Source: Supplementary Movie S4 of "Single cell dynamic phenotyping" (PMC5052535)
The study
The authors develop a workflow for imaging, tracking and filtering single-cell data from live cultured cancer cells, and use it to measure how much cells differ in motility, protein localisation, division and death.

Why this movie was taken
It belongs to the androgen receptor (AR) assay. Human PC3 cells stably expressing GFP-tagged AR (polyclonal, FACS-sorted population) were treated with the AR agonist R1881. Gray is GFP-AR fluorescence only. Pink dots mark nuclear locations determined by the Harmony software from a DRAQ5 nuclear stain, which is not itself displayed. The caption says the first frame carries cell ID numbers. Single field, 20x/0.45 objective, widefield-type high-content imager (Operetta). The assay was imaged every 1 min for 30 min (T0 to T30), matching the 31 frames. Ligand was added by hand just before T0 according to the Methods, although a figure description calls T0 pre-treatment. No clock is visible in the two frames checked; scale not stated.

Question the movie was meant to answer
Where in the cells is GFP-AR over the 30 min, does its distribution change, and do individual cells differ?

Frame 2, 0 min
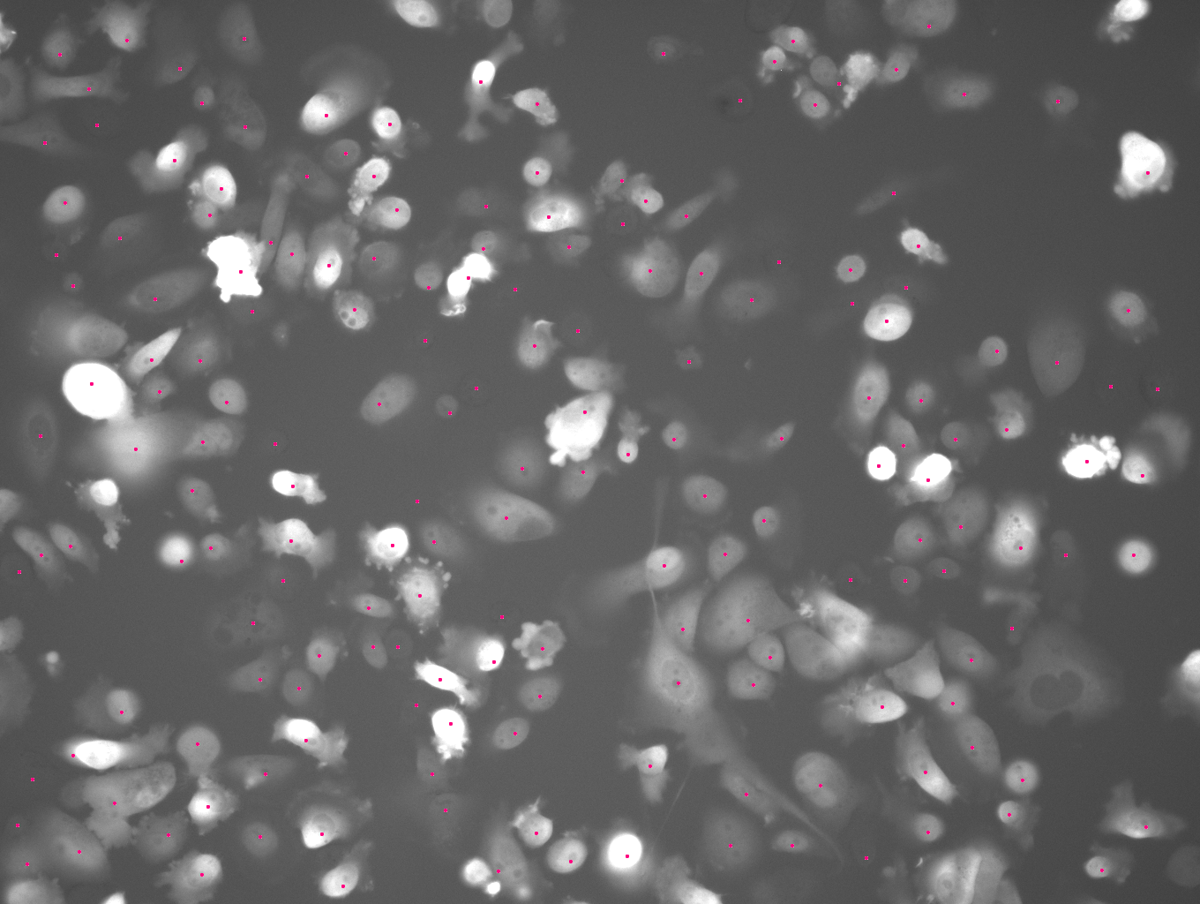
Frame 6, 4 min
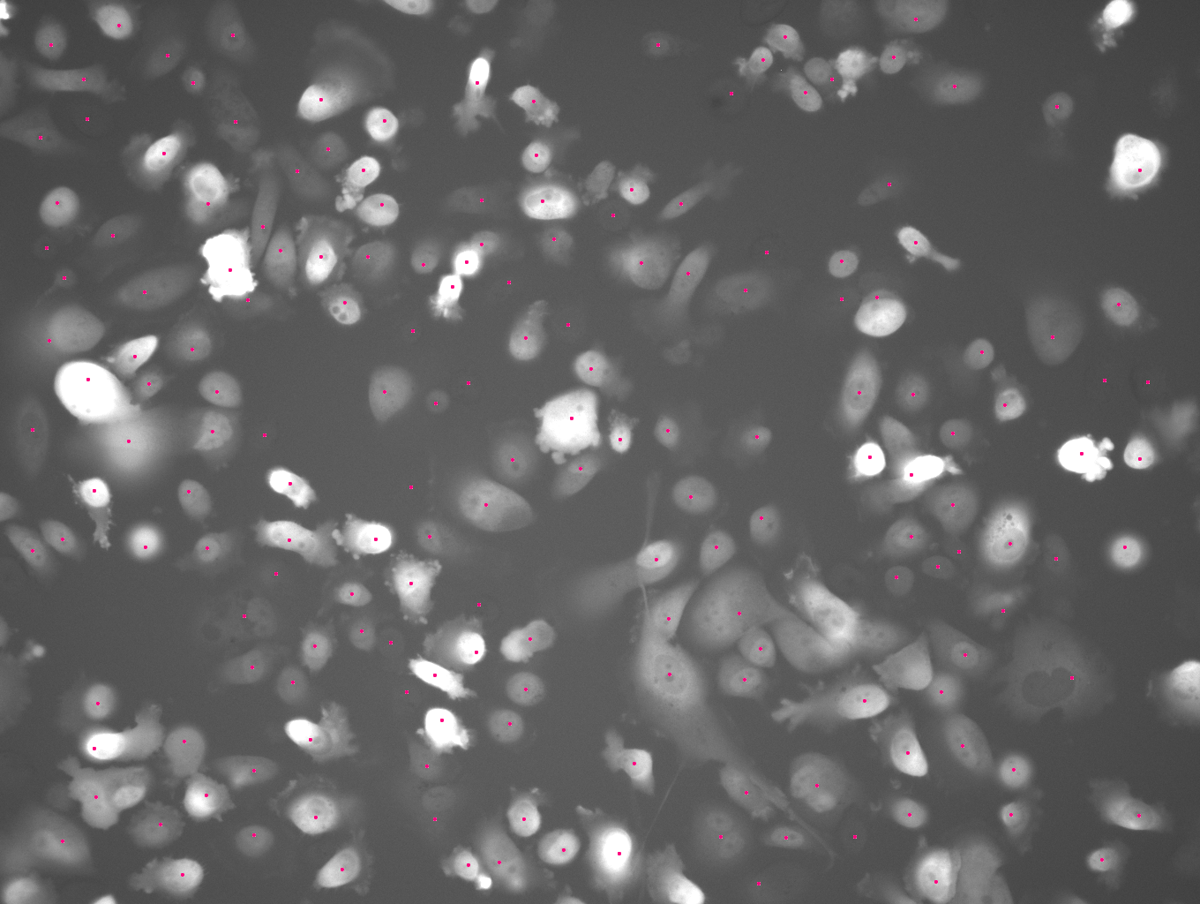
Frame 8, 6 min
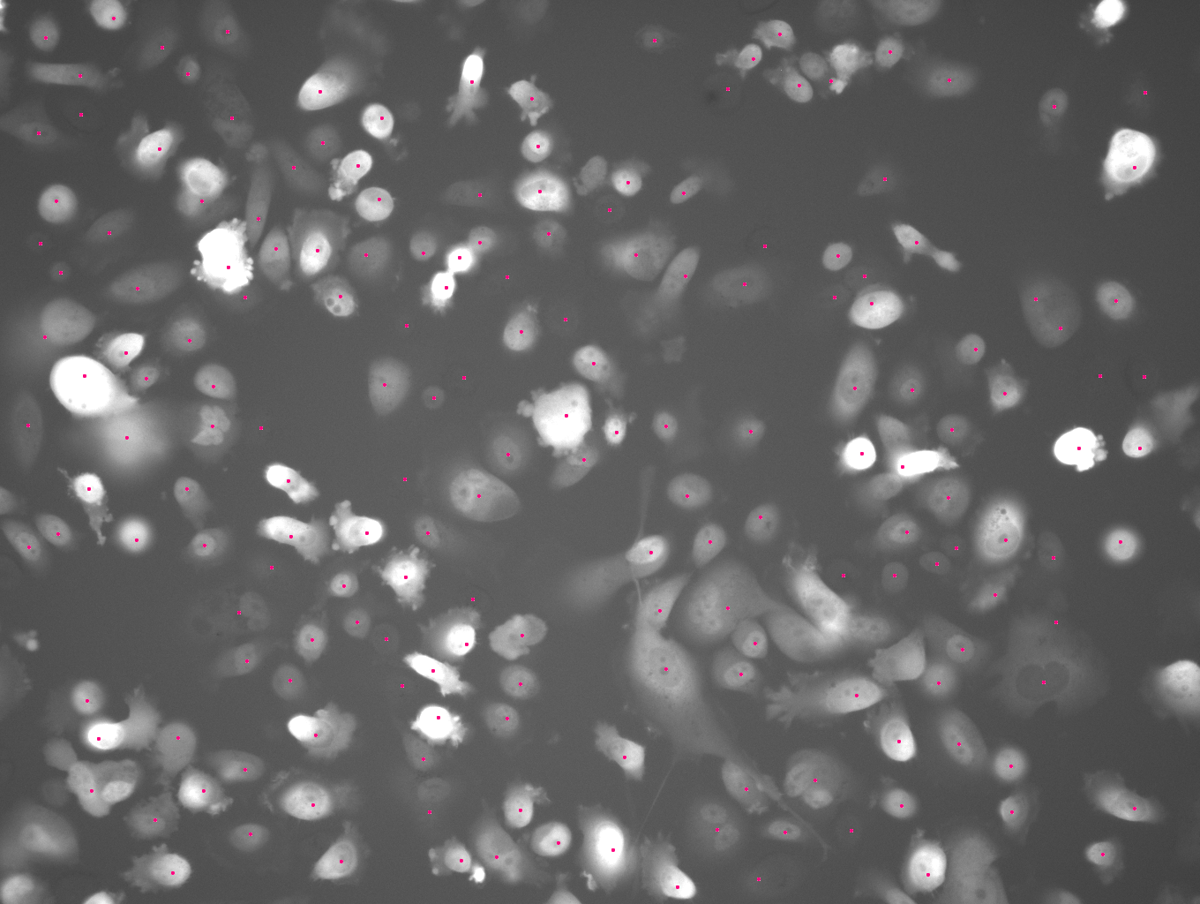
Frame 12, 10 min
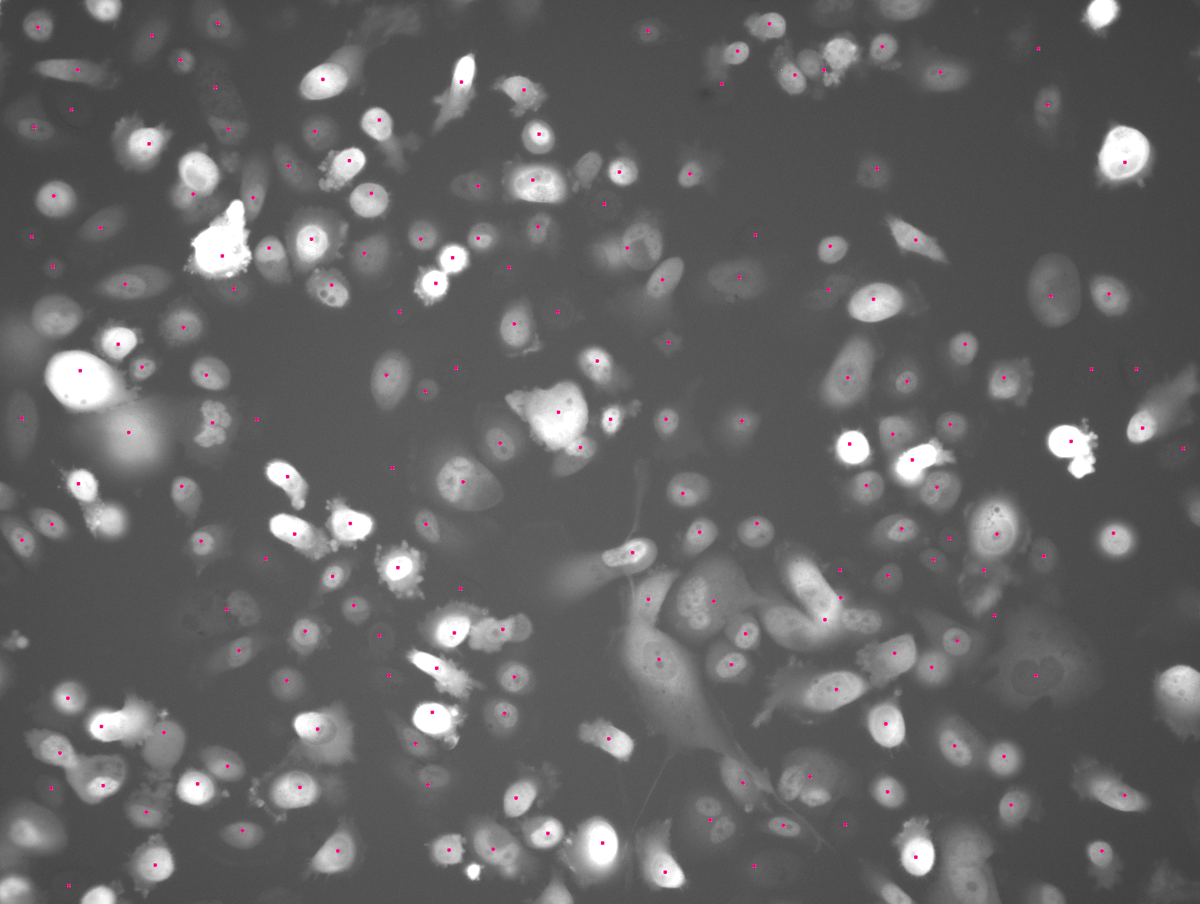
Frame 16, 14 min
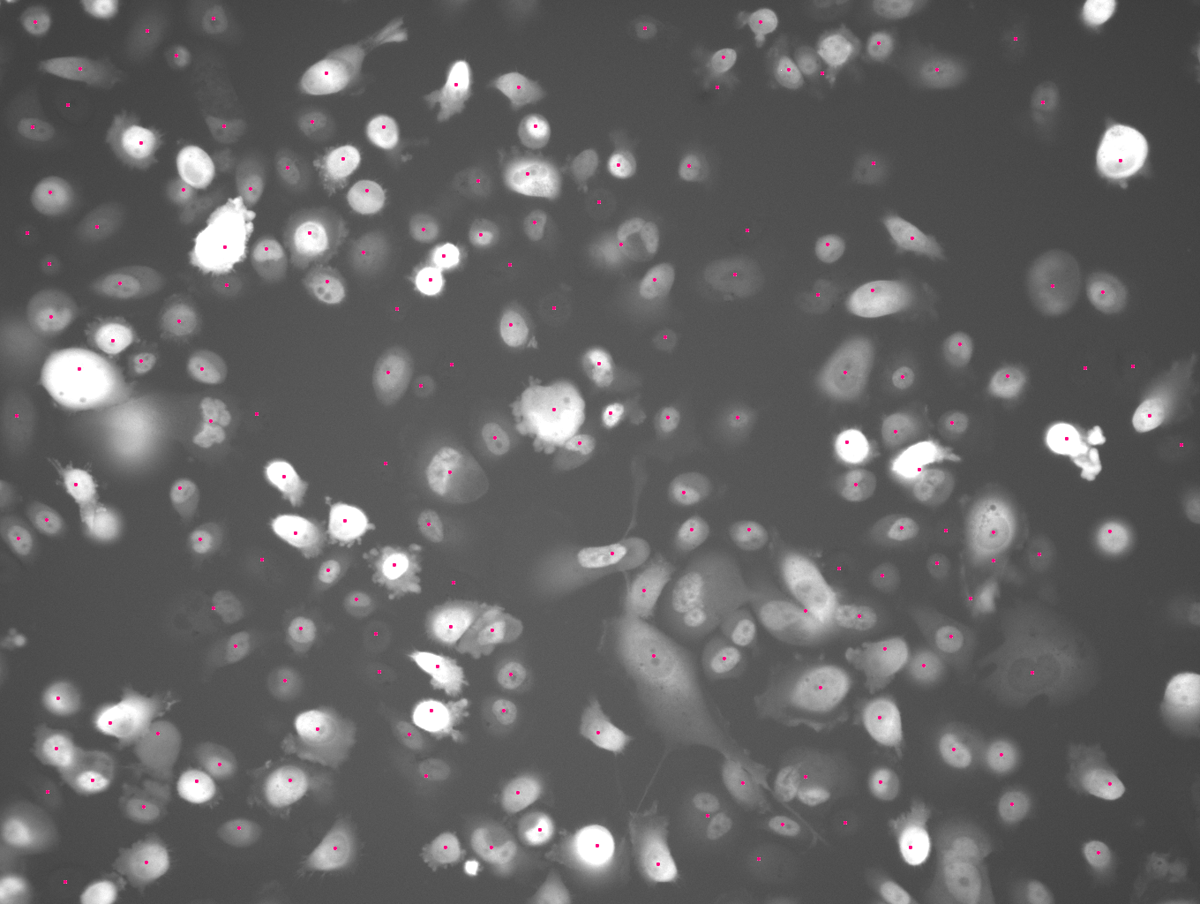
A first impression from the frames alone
The nucleus moves into the end that looked like the tail, so the cell appears to reverse its front-rear polarity. Seen: at 0 min the GFP-AR-bright nucleus sits in a rounded end and a dim taper extends away from it. The nucleus then slides into the taper, stretches while passing through, and rounds again. By 30 min it sits near the opposite end, and the old rounded end has become the thin, dim remnant. The displacement is much larger than the general field drift. Inference: this is more than nuclear wobble. It could be a polarity reversal, contraction of the old front driving the nucleus backward, or motor-driven nuclear transport. The nucleus keeps its receptor signal while squeezed, so no gross envelope leakage is visible. Any link to the agonist is speculative.

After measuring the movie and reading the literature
A nucleus stretches and moves forward, not backward
In one prostate cancer cell, the nucleus lagged in the rear, stretched as it passed a thin strand lying across the cell, and moved into a front that was probably already there, so this looks like ordinary forward crawling, not a cell reversing direction; whether the strand held the nucleus back is untested.

The first reader saw a nucleus slide from a rounded end into a dim taper and proposed polarity reversal. The movement is real; the reversal is not supported. What caused the squeeze cannot be tested here: there is no z-stack, cytoskeletal label, perturbation, vehicle movie or frame before ligand.

After drift correction the nucleus of this one cell travels 93.6 px in 30 min. DRAQ5-based dots agree at 92.6 px, the largest of 152 complete tracks. Aspect ratio rises from 1.5 to 2.6, then falls to 1.66. The nucleus shifts from about 0.68 to 0.2 of the front-to-rear distance.

The taper was probably already the front. A faint, broad, ruffle-edged sheet lies beyond it, suggested in the first frames and clear from about frame 11, though only a few grey levels above background. Body front and rear both move left, and the rounded right end never advances right. The first reader's refutation condition, both tips advancing with the nucleus, is met, although the nucleus moves further than either tip and the front recedes slightly late on.

A fine strand also crosses the cell at its neck and outlasts the cell's passage, so it is not part of this cell. The nucleus starts on its rear side. At frame 11 a narrow nub emerges with its shoulder beside the strand, and speed peaks at 9.8 px/min as the nuclear rear clears it. The strand bends a few pixels in the travel direction and relaxes afterwards, consistent with contact.

Several results weaken a strand-driven squeeze. The waist moves ahead of the strand after frame 12. In the same field another elongated cell slides towards its dim end and rounds with no strand, and several cells shorten. By a combined stretch-and-speed criterion, 4 of 100 objects in this movie and 0 of 40 in S5 qualify; only this one peaks mid-movie, and the other three have no strand and are mostly whole cell bodies. I put the strand's role at about even odds.

Nuclear signal rises and perinuclear signal falls, so no gross leakage is seen; a small rupture would be missed.

The paper's AR figures and supplements show ratios, shape, speed and tracking quality, not this event. Stretching followed by a speed peak on release is known from pores (PMC6627020), and passage around slender obstacles from microposts (PMC9376816). What remains new is only a possible cellular strand as obstacle, in one cell.

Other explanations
1) Polarity reversal (first reader). For: relative position 0.68 -> about 0.2; the late front recedes slightly. Against: destination already carries a dim sheet; body front advances left; rear retracts; the rounded right end never advances right. About 8%; a reversal before T0 cannot be excluded.
2) Spontaneous nuclear movement or rear contraction, strand coincidental. For: waist not pinned; strand-free cell moving to its dim end and rounding; widespread shortening. Against: shoulder, neck and speed peak at the crossing; strand bends and relaxes; of the 4 objects meeting the combined criterion only this one peaks mid-movie (aspect f14, step f15), the others by f8. About 45%; compatible with forward migration.
3) Motor-driven nuclear transport as the main driver. For: nucleus moves more (91 px) than front (54) or rear (42). Against: none decisive; needs microtubule, dynein or myosin tests. About 10%.
4) Artefact (drift, GFP filling the nucleus). Drift subtracted; DRAQ5-based dots agree. Below 2%.
5) Taper is a second cell. No second nucleus or boundary seen; nucleus enters that cytoplasm. Below 3%.
6) R1881 effect: untested, no vehicle movie. Thermal shift or medium addition equally untested.
Percentages overlap where rivals are compatible.

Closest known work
Nearest: PMC6627020 (passages opened): HT1080 nuclei in collagen and microchannels deform, then round with a speed peak on rear release ('recoil'). Same: elongation, peak near release, partial rounding. Left as new: only that the candidate obstacle is a thin cellular strand in flat culture, in one cell, with cause untested.
PMC9376816 (passages opened): nuclei pass slender microposts and collagen fibres by local indentation; trajectory unimpeded; rupture about 5%. Same: slender obstacle, no gross leakage seen. Differs: here the nucleus lags then accelerates.
PMC11338266 (passages opened): protrusion first, nucleus later through a hydrogel channel, by pulling and rear pushing.
PMC3972233 (passages opened): nuclear/cell oscillations of glioma cells on patterns; repeated reversals, no obstacle.
PMC3040221 (opening in search only): R1881 triggers migration of NIH3T3/HT1080; not about nuclear squeezing.

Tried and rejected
Waist pinned at the strand: only at f11-12, then it moves ahead. Rightward advance of the old rounded end: none. Uniqueness: displacement (1st of 152) and step (1st of 100) are the field maxima, but aspect-ratio range is only 4th of 100. A check's high-aspect objects were first taken as other squeezing nuclei; on viewing four in a check (three in S4 high-aspect list plus x925,y772) they are mostly whole bright bodies shortening, so that control is weaker than it looked in both directions. The other 90-px S4 track is a bright cell body moving and rounding without a strand. Lamella patches differ from background by only a few grey levels and include out-of-focus halo, so the sheet rests mainly on the picture in a check. Failed drift script was rerun. No calibration stated; values stay in pixels. Searches for cell-made strands squeezing a nucleus found no direct match, which does not prove absence.

